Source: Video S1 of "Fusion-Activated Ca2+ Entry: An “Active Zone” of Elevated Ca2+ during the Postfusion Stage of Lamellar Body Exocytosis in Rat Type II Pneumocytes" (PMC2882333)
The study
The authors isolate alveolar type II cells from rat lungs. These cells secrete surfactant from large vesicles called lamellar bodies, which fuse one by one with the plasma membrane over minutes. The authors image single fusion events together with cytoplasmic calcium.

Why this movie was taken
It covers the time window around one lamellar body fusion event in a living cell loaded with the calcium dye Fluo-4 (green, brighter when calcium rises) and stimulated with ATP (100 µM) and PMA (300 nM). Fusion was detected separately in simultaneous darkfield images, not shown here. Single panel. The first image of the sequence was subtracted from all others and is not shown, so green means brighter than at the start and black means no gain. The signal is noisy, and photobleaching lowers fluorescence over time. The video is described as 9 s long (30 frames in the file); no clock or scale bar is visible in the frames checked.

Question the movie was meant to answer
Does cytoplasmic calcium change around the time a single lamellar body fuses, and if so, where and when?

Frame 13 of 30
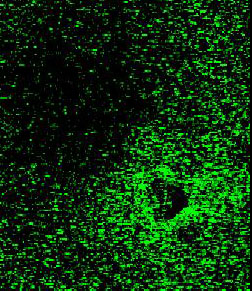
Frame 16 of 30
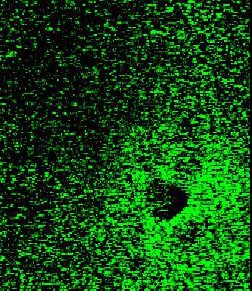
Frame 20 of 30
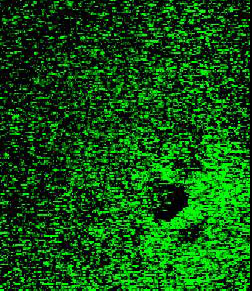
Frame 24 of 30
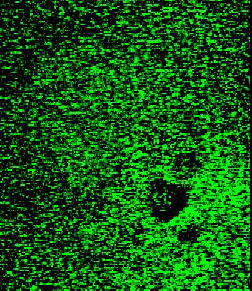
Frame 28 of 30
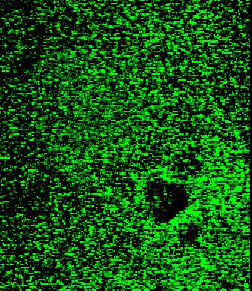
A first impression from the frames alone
One-sided lasting Fluo-4 loss with no matching gain on the opposite rim: uneven expansion or loss of trapped dye rather than a simple sideways shift. Seen: a crescent falls below the reference at about frames 10-11 and persists to frame 30, while the rest of the vesicle keeps weak speckle. Inference: a rigid dye-excluding vesicle moving toward the crescent should leave a lasting bright crescent behind it as dyed cytoplasm fills in. The opposite flank brightens in frames 12-14, but in later frames no rim-hugging gain stands out there against the surrounding calcium rise. This favours one-sided expansion, a focal-plane change, or loss of dye or calcium signal from a compartment on that side of the vesicle. AM-ester dyes are known to enter organelles, so a fused vesicle could lose trapped dye through its pore. The notes considered only displaced cytoplasm.

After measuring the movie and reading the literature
Fused surfactant vesicle may enlarge lopsidedly
In the one filmed fusion of a surfactant vesicle in a lung cell, a lasting dark crescent appears along one side, which fits the vesicle's outline growing mostly in that direction better than it fits a sideways slide or an even loss of trapped dye, though the cause was not tested.

The cause cannot be tested here: there is one fusion event in one movie, clipped at zero, without raw frames, a membrane marker or z-stacks. What follows is about that event only.

A lamellar body is a large store of packed surfactant. When its pore opens, water may enter, small molecules may leave, and calcium enters the nearby cytoplasm. In this subtracted Fluo-4 movie one flank of the fused body goes black and stays black.

That is real. The crescent falls from 16 at frame 9 to 6 at frame 10 and stays at 2.7-6.5 in all of frames 11-30, while the left lumen keeps its speckle. At frame 11 an unfused neighbour is nearly as dark, when bleaching is at its worst; persistence separates them. "One-sided" is slightly too strong: the rim is also darker below and above, and only weakly on the left. The left side has no lasting bright edge.

A rigid slide should leave one. Freely fitted models rank eccentric enlargement first (R2 0.694), then concentric enlargement (0.670), shift with dye loss (0.654), shift (0.644) and even dye loss (0.629); dye loss adds nothing to enlargement. The margins are small, parameters reach their bounds, and the fitted radius gain of about 43% is implausibly large. Unsubtracted panels in Fig 2C show an already dark lumen and, by eye, a body about 20% wider after fusion, a difference of one or two source pixels. The paper quotes volume gains up to more than 20%, about 6% in diameter. Swelling alone therefore does not match the apparent size, and a tilt, flattening or focal change of this body may contribute.

The authors suggested instead that a minor amount of Fluo-4 escapes through the pore. For them: the fused body is darker overall than two unfused neighbours (30 against 83 and 85), and dye leaves fused lamellar bodies in later work with LysoTracker. Against: its left lumen is no darker than unfused centres, and the loss sits at an edge. A one-sided dye pocket remains possible.

So the first reader was right about the crescent and right to doubt a simple shift. Uneven enlargement is the likeliest remaining reading at about even odds. Darkening and swelling are both already in the source paper; only the asymmetry, and the idea that enlargement explains it, are not. All five figures and Fig S1 were checked. With one event, interest is low to modest.

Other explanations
1. Loss of trapped Fluo-4 through the pore (the authors' suggestion), about 20% as main cause. For: onset fits pore opening; the fused body averages 30 against 83 and 85 in two unfused neighbours at a similar surround (142.6 vs 142.4 and 128.6), though the neighbours' 15-px discs may include cytoplasm. Against: the left lumen (about 60) is no darker than unfused centres (about 40-65); an even loss fits worst of seven models (R2 0.629). Not excluded: a dye-containing pocket on one side, or a small added loss.
2. Focal change, tilt or flattening of this body alone, about 20%. For: widefield, no z data; would help explain an enlargement too big for swelling. Against: neighbours do not change in parallel and the field is stable.
3. Rigid sideways shift, about 5%. Against: no bright trailing crescent; the free fit gives only -0.4 px in x, away from the crescent.
4. Noise, compression or subtraction artefact, about 5%. Against: persistence over 20 frames. Clipping does exaggerate contrast.

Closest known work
Nearest: PMC2882333 (source, opened): same event; reports the darkening, proposes dye loss, and states swelling in general. Left as new: only the one-sided pattern and the suggestion that enlargement, not dye loss, makes it, in one event. Its reference 19 for swelling was not read.
PMC4265738 (opened, passages): LysoTracker Red leaves fused lamellar bodies through the pore; same vesicle and route, different dye that accumulates, no crescent in the passages.
PMC3792447 (opened, passages): review of fusion-activated calcium entry; slow pore and retained content; no crescent.
PMC4359923 (opened, passages): actin-coat compression after fusion, from 15 s on; later stage.
PMC8750383 (opened, passages): review, lamellar bodies dehydrate as they mature; no imaging of this.
PMC10501449 (abstract only): pore dynamics of large Drosophila vesicles.
PMC2198834: could not be opened.

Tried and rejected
Rigid shift: disfavoured by the missing trailing edge and by the fits. Even dye loss alone: worst fit, but not excluded as a contributor. Dye loss plus eccentric enlargement: no better than enlargement alone. The first forward model used hand-chosen parameters, so it was replaced by free fits. Drift and duplicate frames: excluded. Pixel measurement of raw Fig 2C: figure files are not in the sandbox, so sizes are by eye. Timing: Fluo-4 data in Fig 4B were acquired at 5/s and the bleaching minimum at frame 11 fits 2.2 s in Fig 2D, so 30 frames may cover about 6 s rather than 9 s (inference). Eight literature searches showed no report of a one-sided crescent.

